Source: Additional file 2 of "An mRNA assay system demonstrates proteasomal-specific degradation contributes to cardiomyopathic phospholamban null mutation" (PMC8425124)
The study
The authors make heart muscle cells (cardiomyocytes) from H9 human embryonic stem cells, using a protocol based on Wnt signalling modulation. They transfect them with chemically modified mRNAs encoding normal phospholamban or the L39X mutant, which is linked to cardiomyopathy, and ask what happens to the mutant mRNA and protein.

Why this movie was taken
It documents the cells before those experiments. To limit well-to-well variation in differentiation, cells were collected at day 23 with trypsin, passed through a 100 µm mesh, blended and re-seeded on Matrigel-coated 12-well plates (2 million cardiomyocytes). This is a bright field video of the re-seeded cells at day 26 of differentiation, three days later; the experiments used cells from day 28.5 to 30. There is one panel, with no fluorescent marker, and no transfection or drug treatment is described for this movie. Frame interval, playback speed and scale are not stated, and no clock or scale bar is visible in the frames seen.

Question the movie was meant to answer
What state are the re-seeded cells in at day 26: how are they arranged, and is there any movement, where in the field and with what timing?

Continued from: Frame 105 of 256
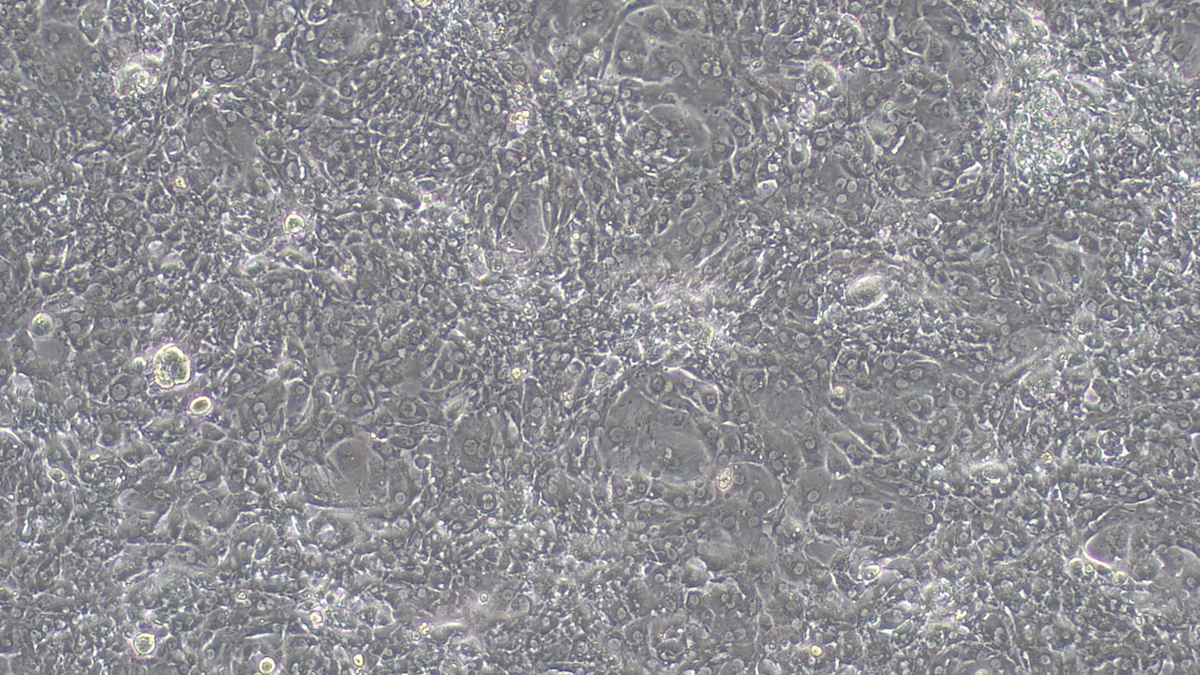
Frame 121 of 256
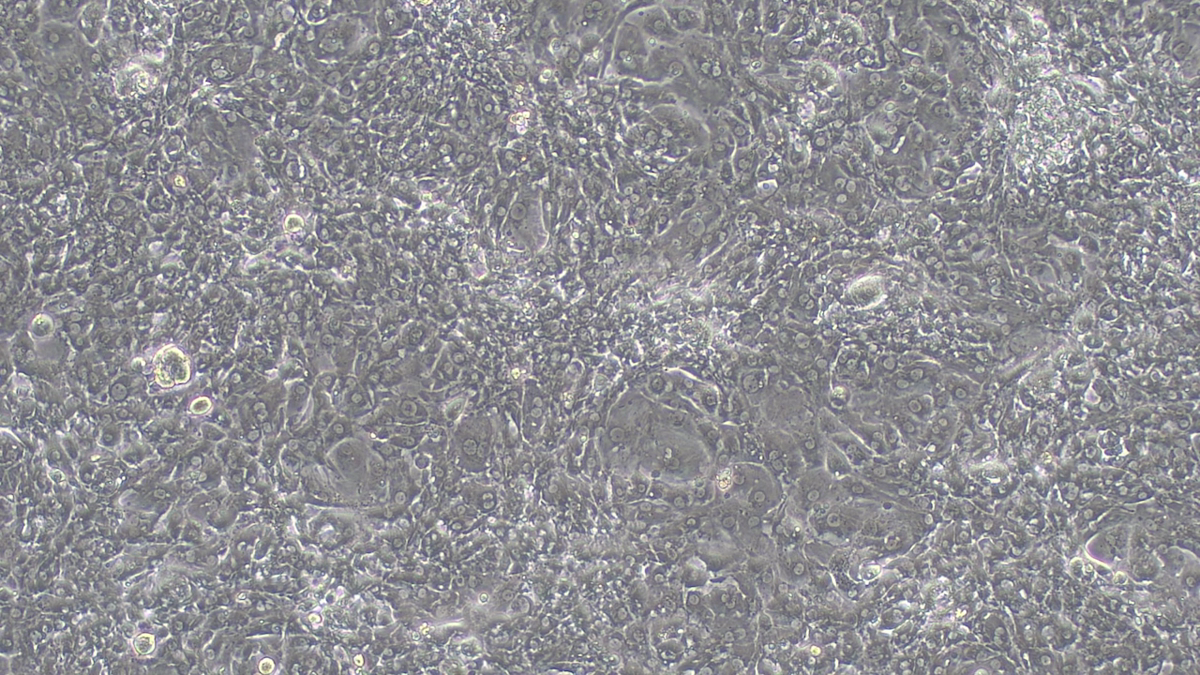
The layer reaches full contraction, holds it and begins to relax. Shortening slows after frame 106 and is essentially complete by frame 109, and the cells stay contracted until about frame 116. From frame 117 they recoil, and by frame 121 displacement has fallen to just under half. The central patch, the cells beside the dense clump and the upper flat islands all move back along their inward paths.

The peak displacement pattern almost exactly repeats that of the first beat in both size and direction. The same cells therefore shorten against the same attachments each time, and amplitude doesn't visibly fade. The hold lasts about eight frames, some 0.3 seconds at ordinary video speed, and fits a sustained calcium signal under a long action potential. Relaxation then fits calcium removal by SERCA, under phospholamban's restraint, and by sodium–calcium exchange. Single cells in one video study showed almost no plateau (PMC3984432), so mechanical loading within the sheet may also contribute to the hold.

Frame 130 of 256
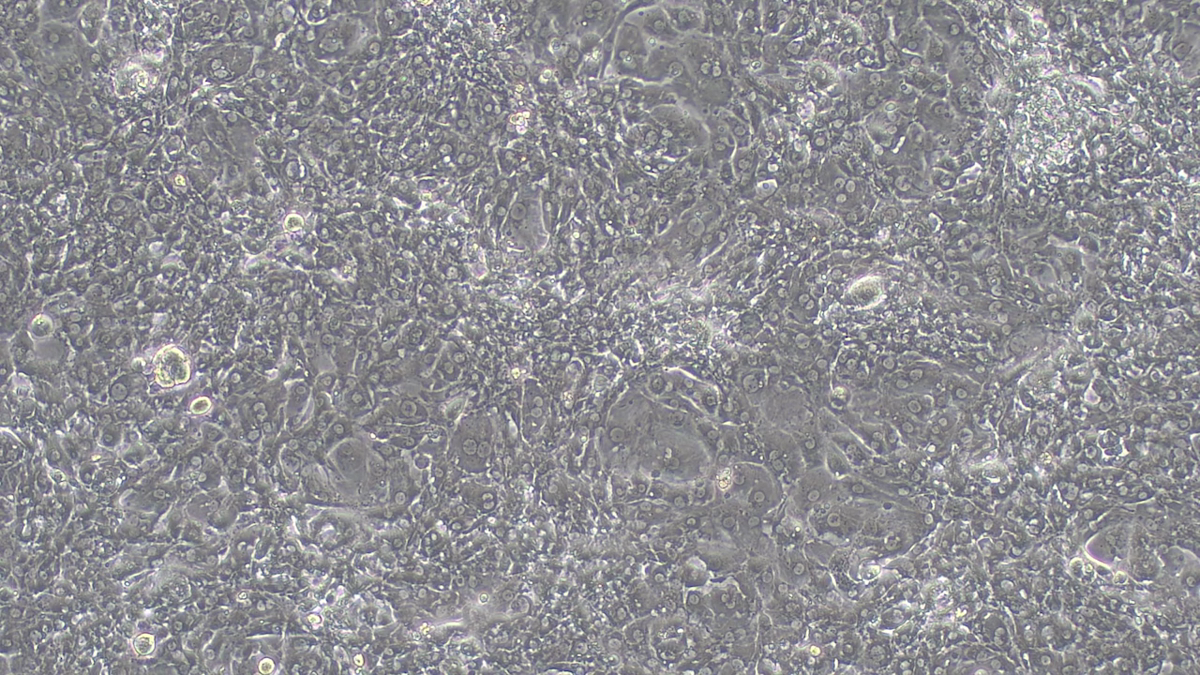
The cardiomyocytes continue to relax. Displacement falls quickly from just under half at frame 121 to a little over a quarter by frame 123, then creeps down to just under a fifth by frame 130. No group shortens again. The refractile clump on the left, the flat cells and their nuclei return with the tissue around them, and the central patch is close to its resting outline.

The same two-phase recoil followed the first beat, with a fast phase ending when about a quarter of the displacement remained. Most cross-bridges have probably detached by then. The slower part may reflect calcium still being cleared, by SERCA and sodium–calcium exchange, or viscoelastic recovery of the stretched layer and Matrigel. Half-shortening to half-relaxation took about 17 frames in this beat, against 18 in the first, so the contraction cycle is highly reproducible from beat to beat.

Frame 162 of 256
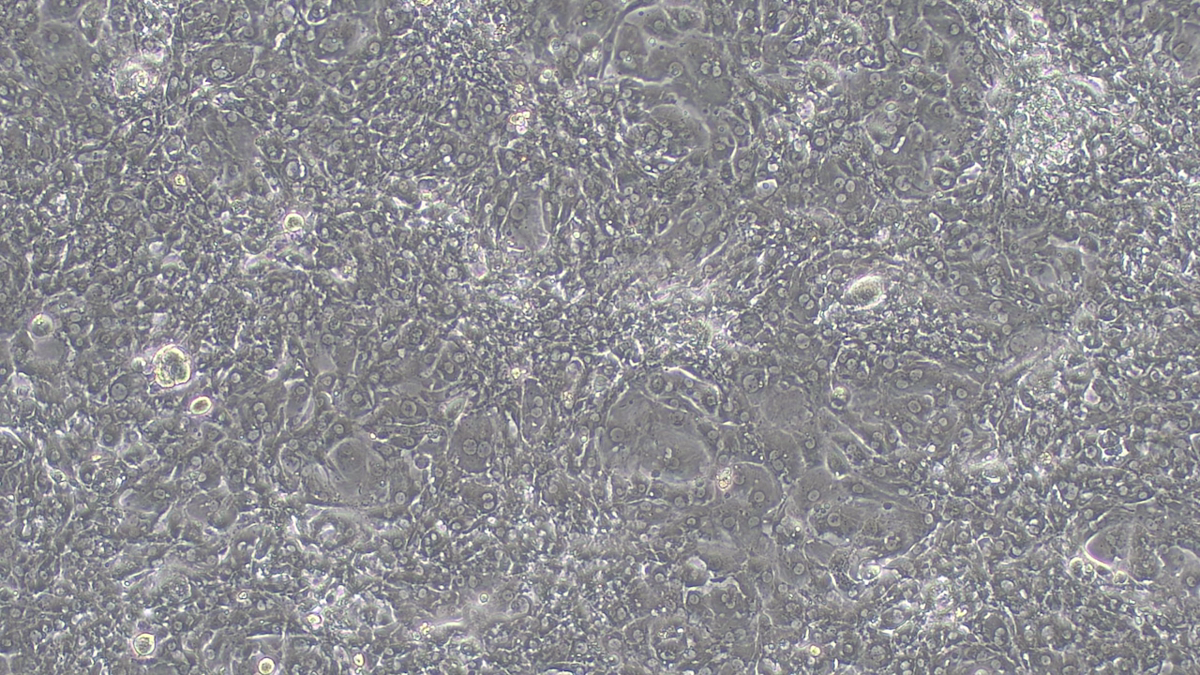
The layer returns gradually to rest over these 32 frames and begins no new contraction. The displacement remaining at frame 130, just under a fifth, shrinks to about an eighth by frame 140 and a twentieth by frame 162. The packed cells on the left, the broad flat cells below them and the attached rounded cells keep their arrangement throughout.

This is the same slow diastolic tail that followed the first beat, so it belongs to the cycle and is not a chance drift. Cardiomyocytes in this phase have low cytosolic calcium and mostly detached cross-bridges while the pacemaker mechanism recovers. The quiet is therefore a pause between beats, not failure to beat.

The first two contractions began about 91 frames apart. If pacemaking is steady, the next should start near frame 193 and repeat the same pattern of pulls.

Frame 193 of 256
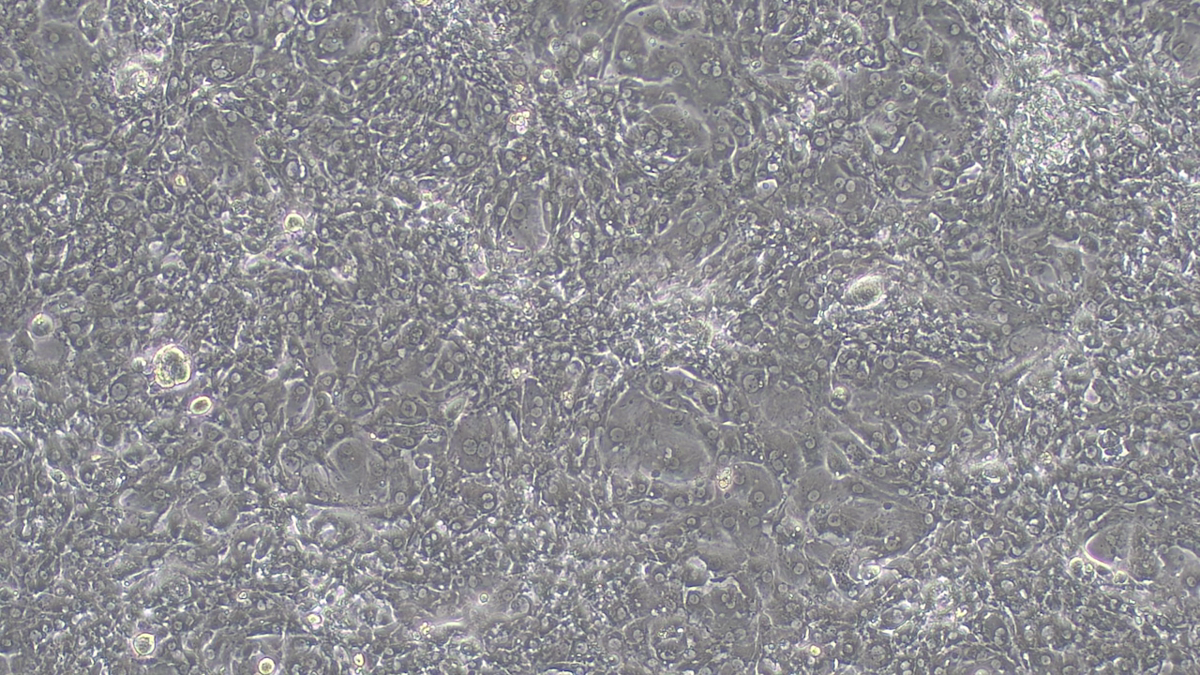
The cardiomyocytes rest for most of this interval and then begin their third contraction, at the predicted time. Through frame 191 the packed cells, the flat islands and the central patch stay at rest, with the slow recoil of the previous beat finished. At frame 192 a slight pull appears around the upper flat islands and the dense clump. By frame 193 about a fifth of the usual displacement is present across much of the layer, and the central patch softens because its cells are starting to move. The opposite side of the sheet lags by about a frame or less.

Onset comes about 91 frames after the second beat, matching the first interval to within about a frame. Such regularity fits one dominant pacemaker driving an electrically coupled sheet. As before, the early lead on the island side could mark the direction of activation or simply cells that develop force faster.

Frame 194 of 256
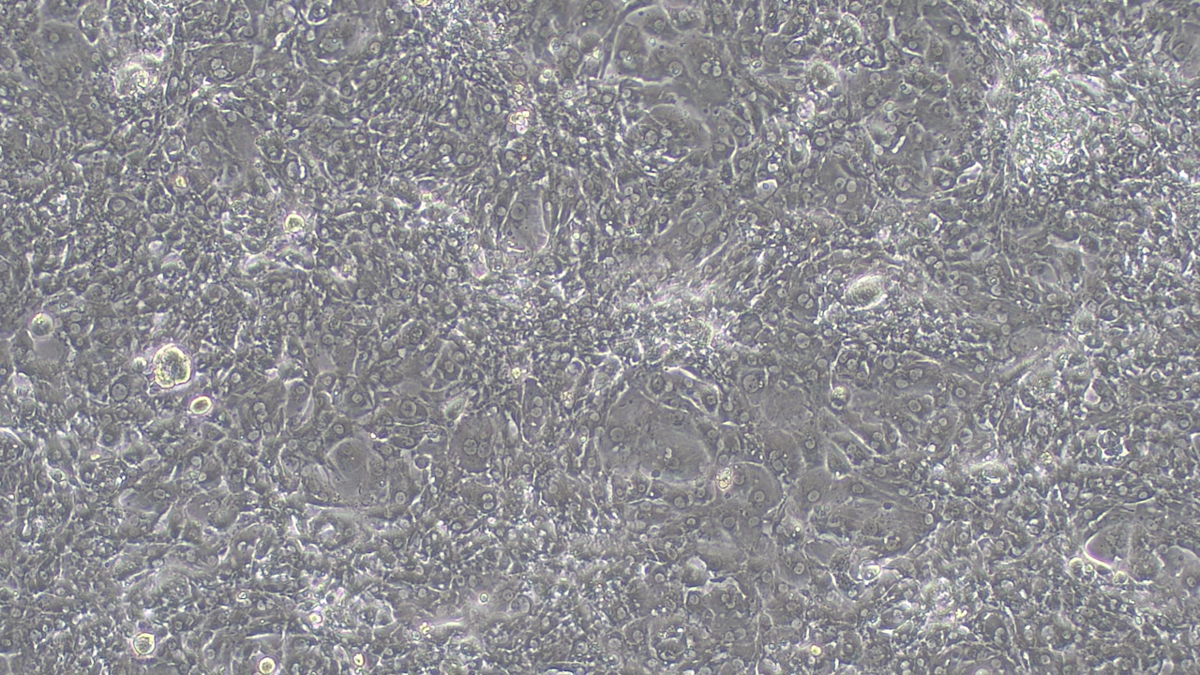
The contraction accelerates, and the layer makes its largest one-frame pull of this beat. Displacement rises from about a fifth to just over half of its usual maximum, in packed cells on both sides of the field and in the central patch together. Near the left refractile clump, a cell to its right takes on a rounder outline and nearby rims change as the tissue is pulled, while the clump and the rounded cell beside it move little. Elsewhere groups move in other directions, so the field has not simply shifted or gone out of focus.

This steep rise fits near-synchronous calcium release after an action potential has spread through gap junctions, with myofilaments loading attachments that have not yet begun to recoil. The same cells shortened at this stage of the earlier two beats. The three onsets give two intervals of about 91 frames, or roughly 16–20 beats a minute if playback is 25–30 frames per second.

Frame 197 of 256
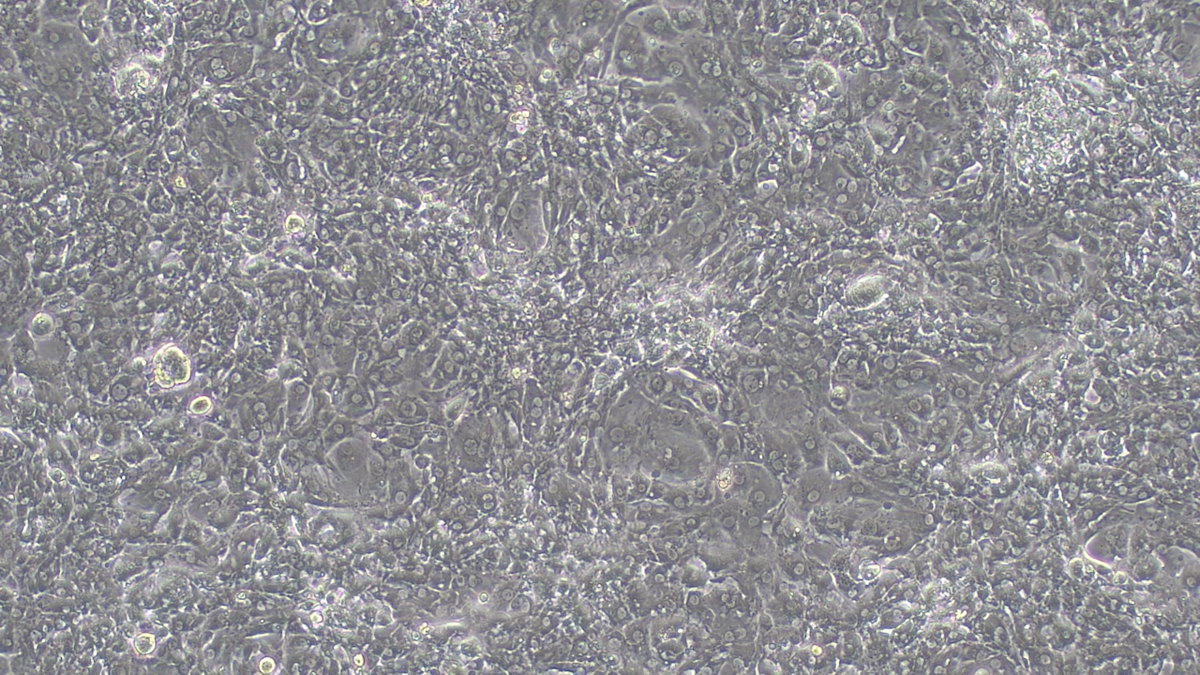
The whole layer goes on shortening and is close to its peak. Displacement climbs from just over half to about nine tenths in these three frames. The right side does not follow the left: both advance together, the right if anything slightly ahead. The small lead of the cells around the upper flat islands and dense clump has nearly closed. Packed cells beside the clump are drawn toward it, and the flat islands and large refractile body are carried by the tissue around them.

All three beats show this order, so the lead of the island side is reproducible. Its cause is less clear. Electrical impulses in comparable human embryonic stem cell-derived sheets travel at up to about 120 mm per second by day 28 (PMC5339708), too fast to be followed reliably at this frame rate, if playback is ordinary. Differences in the delay from excitation to force may contribute, so no pacemaker can be located from these movements.

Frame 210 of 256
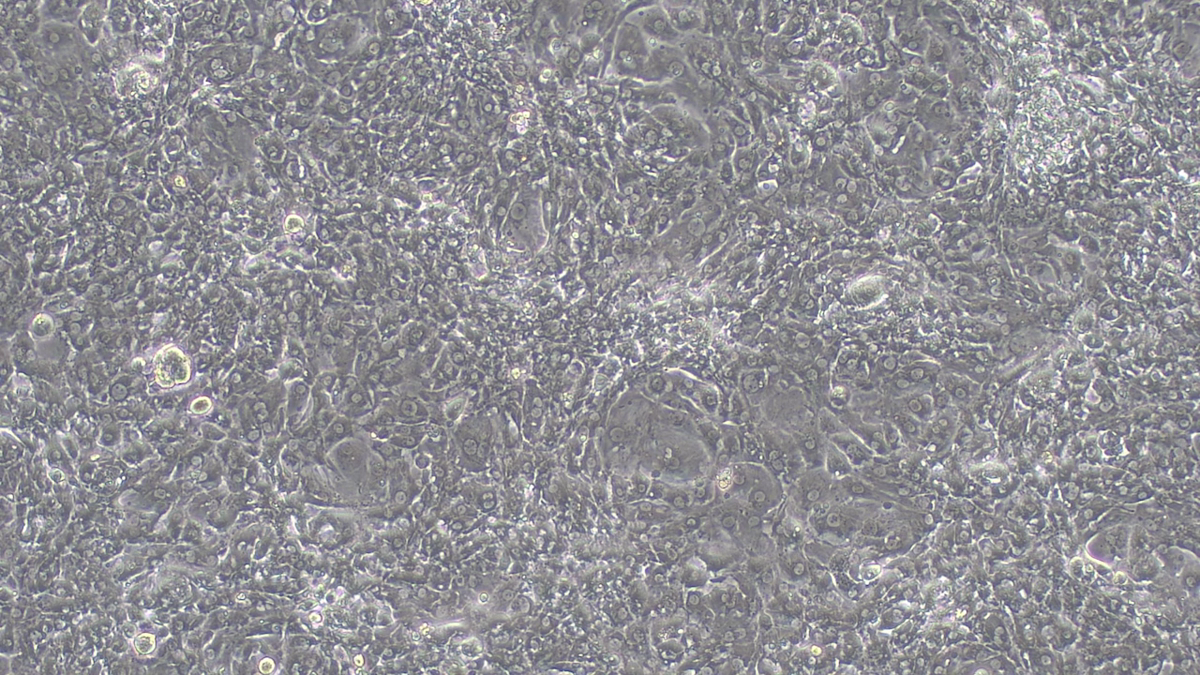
The cardiomyocytes reach full contraction, hold it and start to relax. Displacement levels off by about frame 199 and stays near its maximum until frame 207. Recoil begins at frame 208, and at frame 210 about two thirds of the displacement remains. Cells around the upper flat islands and the dense clump return slightly ahead of those at the opposite side, as they did on shortening. The central patch softens as its cells slide back.

The third peak repeats the first two almost exactly in pattern and size, so the same set of cells contracts each time with stable strength. The hold of eight or nine frames fits prolonged calcium activation, perhaps with some mechanical loading by the sheet. The reversal fits cross-bridges detaching as SERCA, held back by phospholamban, and sodium–calcium exchange lower calcium. At an assumed 25–30 frames per second the layer beats about 16–20 times a minute, within the 12–66 reported for single stem-cell-derived cardiomyocytes (PMC3984432).

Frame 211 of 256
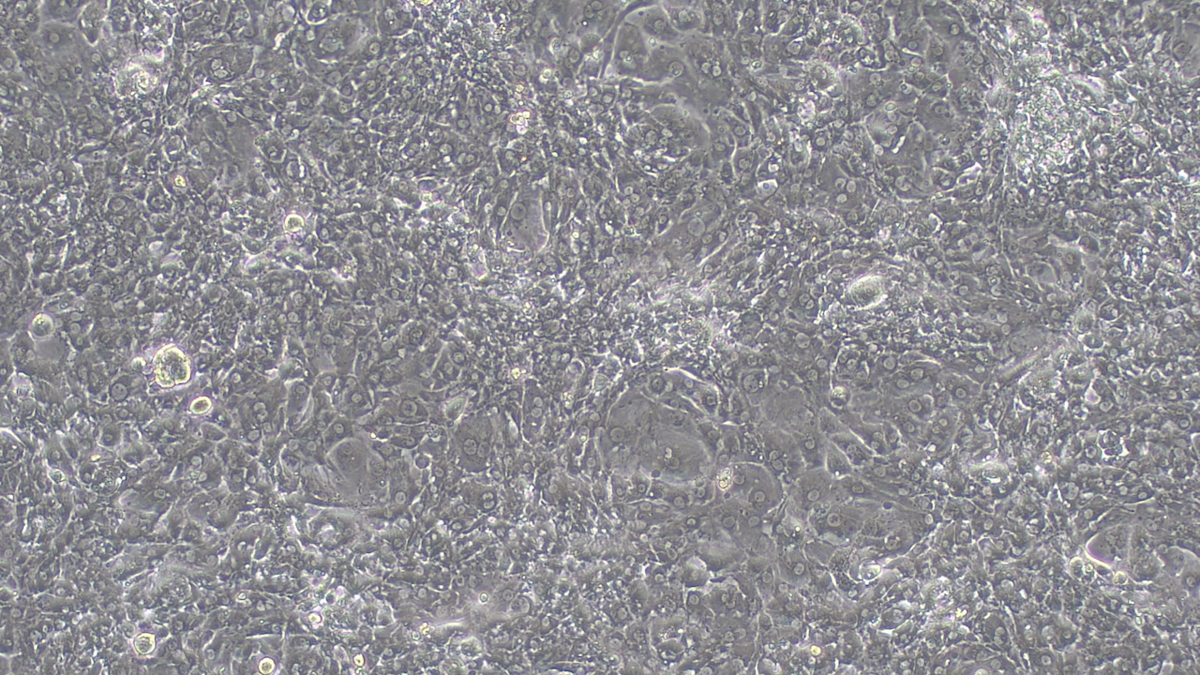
The cardiomyocytes relax rapidly in this single step, the fastest one-frame recoil of the beat. Displacement drops from about two thirds to about half of its peak, on both sides of the field and in the central patch. The small changes of outline below and beside the left refractile clump are part of this return: borders and nuclei sharpen as the cells there move back toward the shape they had before the beat.

The change cannot be a new contraction, because the movement runs along the earlier inward paths in the opposite direction. It fits the steep phase of relaxation, when falling calcium lets many cross-bridges detach together and the stretched neighbours and Matrigel restore the layer. Half-shortening to half-relaxation has again taken about 17 frames, as in the earlier beats, so relaxation keeps its timing from beat to beat.

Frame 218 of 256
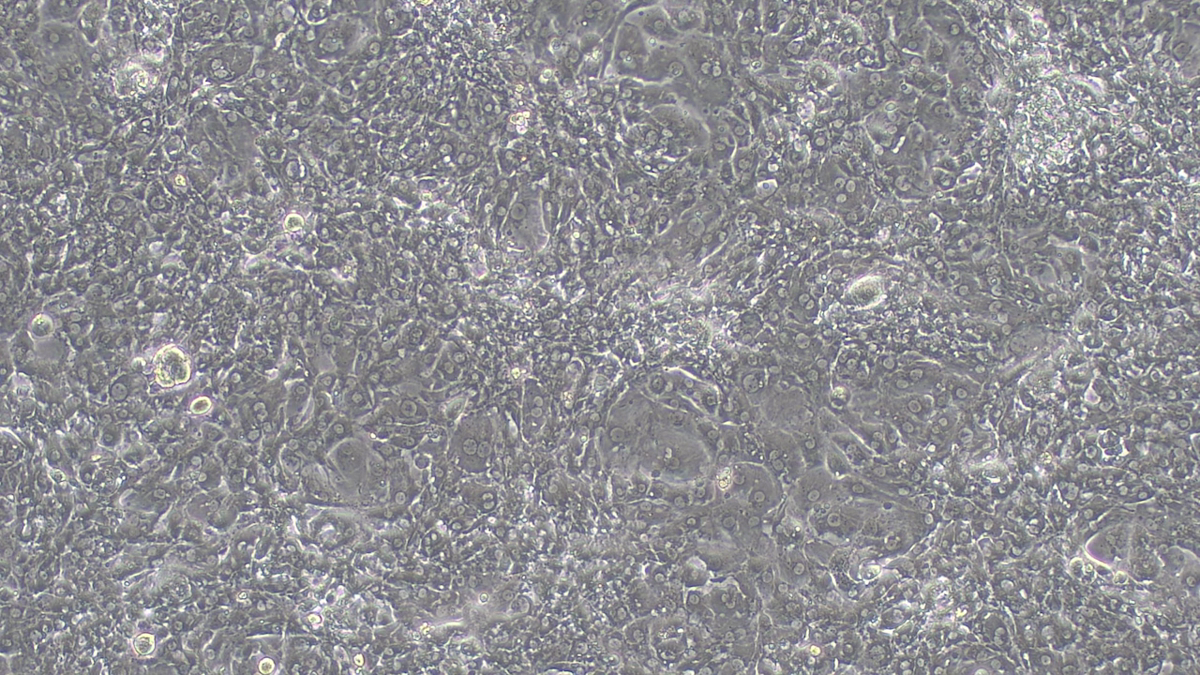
The layer is finishing its rapid recoil. Displacement falls from about half at frame 211 to a quarter by frame 214, then slows and stands at about a fifth at frame 218. The cells to the right of the refractile clump, whose rims and smooth pale area become more distinct, are returning to the outlines they had before the beat. They are not shortening on their own, and the rest of the sheet recoils with them.

A local contraction would have suggested poor coupling, but the shared recoil supports a connected sheet. The bend from fast to slow near a quarter of the displacement has followed each of the three beats. The slow part could be late calcium removal by SERCA and sodium–calcium exchange, or viscoelastic recovery of cells and Matrigel; a movement record cannot choose between them.

